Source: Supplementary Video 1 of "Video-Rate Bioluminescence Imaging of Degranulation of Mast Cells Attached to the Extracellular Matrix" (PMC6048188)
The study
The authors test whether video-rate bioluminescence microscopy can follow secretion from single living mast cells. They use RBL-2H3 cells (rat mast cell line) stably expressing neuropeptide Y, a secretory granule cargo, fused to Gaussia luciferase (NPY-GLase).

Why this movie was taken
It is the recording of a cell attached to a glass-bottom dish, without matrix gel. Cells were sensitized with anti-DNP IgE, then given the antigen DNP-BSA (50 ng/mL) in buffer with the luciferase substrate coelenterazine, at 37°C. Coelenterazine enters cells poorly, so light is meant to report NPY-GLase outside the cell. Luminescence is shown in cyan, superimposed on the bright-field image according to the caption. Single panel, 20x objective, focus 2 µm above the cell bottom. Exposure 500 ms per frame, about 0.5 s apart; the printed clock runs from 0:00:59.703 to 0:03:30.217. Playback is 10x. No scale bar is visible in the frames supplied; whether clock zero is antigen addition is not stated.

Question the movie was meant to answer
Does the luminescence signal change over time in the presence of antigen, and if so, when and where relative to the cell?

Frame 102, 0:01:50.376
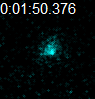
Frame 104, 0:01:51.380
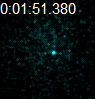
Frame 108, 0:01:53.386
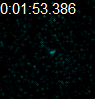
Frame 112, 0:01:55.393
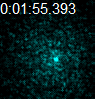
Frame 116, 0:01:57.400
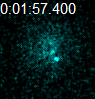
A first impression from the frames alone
Two neighbouring release places fire alternately, with shortening gaps, then stop together. Pulses two to five come from place A, place B, A again, then at or just beyond B. The gaps are about 4.0, 2.5 and 1.0 s, and about 20 s without a pulse follow. Each place still holds a compact spot when its neighbour fires, and both spots are visible together at frames 120-122. The notes treat this as clustering; the alternating order and the joint stop are what stand out. Possible causes are a shared local calcium rise, coupling between two docked granules, compound fusion spreading between granules, or chance. Four events cannot exclude chance, and the fifth pulse may come from a third granule beside B.

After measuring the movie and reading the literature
Release burst reuses one spot; alternation unproven
One stimulated mast cell released its cargo four times in 7.5 seconds, from one spot, a second spot 5 micrometres away, the first spot again and then most likely a third place, so it is a short burst with one spot used twice, and turn-taking between two spots is not shown.

Do two release places on a stimulated mast cell take turns, ever faster, and then stop together? The tests that would decide the cause (calcium imaging, unclipped photon data, many cells) cannot be run here, and the evidence is one burst in one cell.

The burst is real. Light rises in four steps at frames 102, 110, 115 and 117, with gaps of 4.0, 2.5 and 1.0 s; the next pulse comes 19.6 s later. Two compact spots, A and B, outlast the spreading clouds, stay fixed within about a pixel, and are seen together after frame 117. A brightens again at the third step, and its two clouds lie 1.3 pixels apart, the only one of 21 pulse pairs so close. So A was used twice, with B in between: one instance.

The alternation most likely fails at its last step. With the fading earlier cloud modelled, the fourth pulse is centred about 6 pixels, or 4 um, below B, and 4.3 to 6.7 pixels below it across 24 versions of the model. A fit forced to B is worse than one at the later site D, and a faint third spot appears briefly. This is not proof. A lop-sided cloud, moved so that its spot lay on B, was recovered 4.4 pixels away; display clipping hides B's own change; pulse 4's successor is also 5.5 pixels from the D cloud; and a fit to the following frame was uninformative. I leave 20% for an origin at B.

Even a true A-B-A-B order would carry little weight. Three gaps shorten by chance one time in six, and two firings each alternate one time in three. The joint stop is one silent interval in a cell that was mostly silent. The sites are about 5 um apart, too far for fusion between adjoining granules (inference). Video 2 gave no A-B-A return among 22 strong onsets, with about one expected, although the detector missed the real pulse at 117 in the main movie. Nor were successive events there closer than chance. The clustering in time is unusual for even firing, P 0.006 to 0.04, but was chosen after being seen.

The best account is an ordinary burst with one place reused. A calcium rise may underlie it, as calcium oscillations in this line are said to correlate with exocytosis; this is untested. One partly emptied granule or two close ones cannot be told apart.

The source paper prints the last three pulses in Fig 4B, marks three sites in 4A and plots the burst in 4C, and describes pulsatile release from different areas; it does not mention order or reuse. Repeated and sequential secretion at hot spots was already shown with this reporter in HeLa cells (PMC3182179).

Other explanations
(1) Pulse 5 came from B with a displaced cloud, giving A-B-A-B by chance: about 20%. For: B stays bright after 117, clipping hides its change, a moved lop-sided cloud gives a 4.4 px shift. Against: p5 is usually 5-6 px off, and pulse 3 from B was centred.
(2) A-B-A-B through true coupling of the two sites: about 4%. Against: one instance, 5.2 um spacing, none in Video 2.
(3) Compound fusion spreading from A to B: about 3%. Against: the spacing, and no bridge resolved. Documented in RBL cells for adjoining granules.
(4) Imaging artefact: under 3%. No duplicates, spots fixed, clock continuous; masked and unmasked fits agree within about 0.4 px.
Questions left open inside the best explanation: whether A's two pulses are two partial releases of one granule or two close granules (about even; cannot be resolved at 0.65 um/px), and whether the clustering is chance (about 25%) or a raised release probability.

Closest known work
Nearest: PMC3182179 (opened passages), MMP2-GLase in HeLa cells: repeated secretion in about 2.5 um hot spots, secretions occurring one after another within a few seconds along the leading edge, spots lasting a few seconds. Same: reporter, reuse of places, close succession. Differs: cell type, cargo, no antigen. Left as new: one instance of reuse of one place within 6.5 s in an antigen-stimulated mast cell.
PMC6048188 (opened, source): prints the same pulses.
PMC5681557 (opened passages): full, kiss-and-run and sequential compound exocytosis in RBL cells, the sequential fusion being of adjacent granules.
PMC4133723 (opened passages): antigen-evoked calcium oscillations in RBL cells, said to correlate with exocytosis (citing Kim 1997, not opened); no single-site secretion imaging in the passages read.
PMC8945366 (abstract opening only): partial release from single vesicles.
No report of alternating release between two sites was met in 8 searches.

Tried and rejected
Plain frame-difference fits failed on the second frames of pulses and misplaced some, so the earlier cloud was modelled. The automatic detector misfired on spreading clouds (20 hits for 8 pulses in the main movie). At peak >60 it gave six true pulses and no false ones but missed 117 and 265; the 22 Video 2 onsets were picked from its list by hand. Injected strong pulses gave 300 of 300 hits in Video 2, but this control has no blank and existing pulses could contribute, and the detector still missed the real pulse 117; the zero for A-B-A is therefore moderate evidence. A fit to frame 118 returned (66.9, 53.8), sigma 17, far from the frame-117 centre, and does not help locate pulse 5. Consecutive Video 2 events are not significantly closer than shuffled ones (18.9 against 20.7 px, P=0.17), so no local coupling is seen there. First script failed on an import.

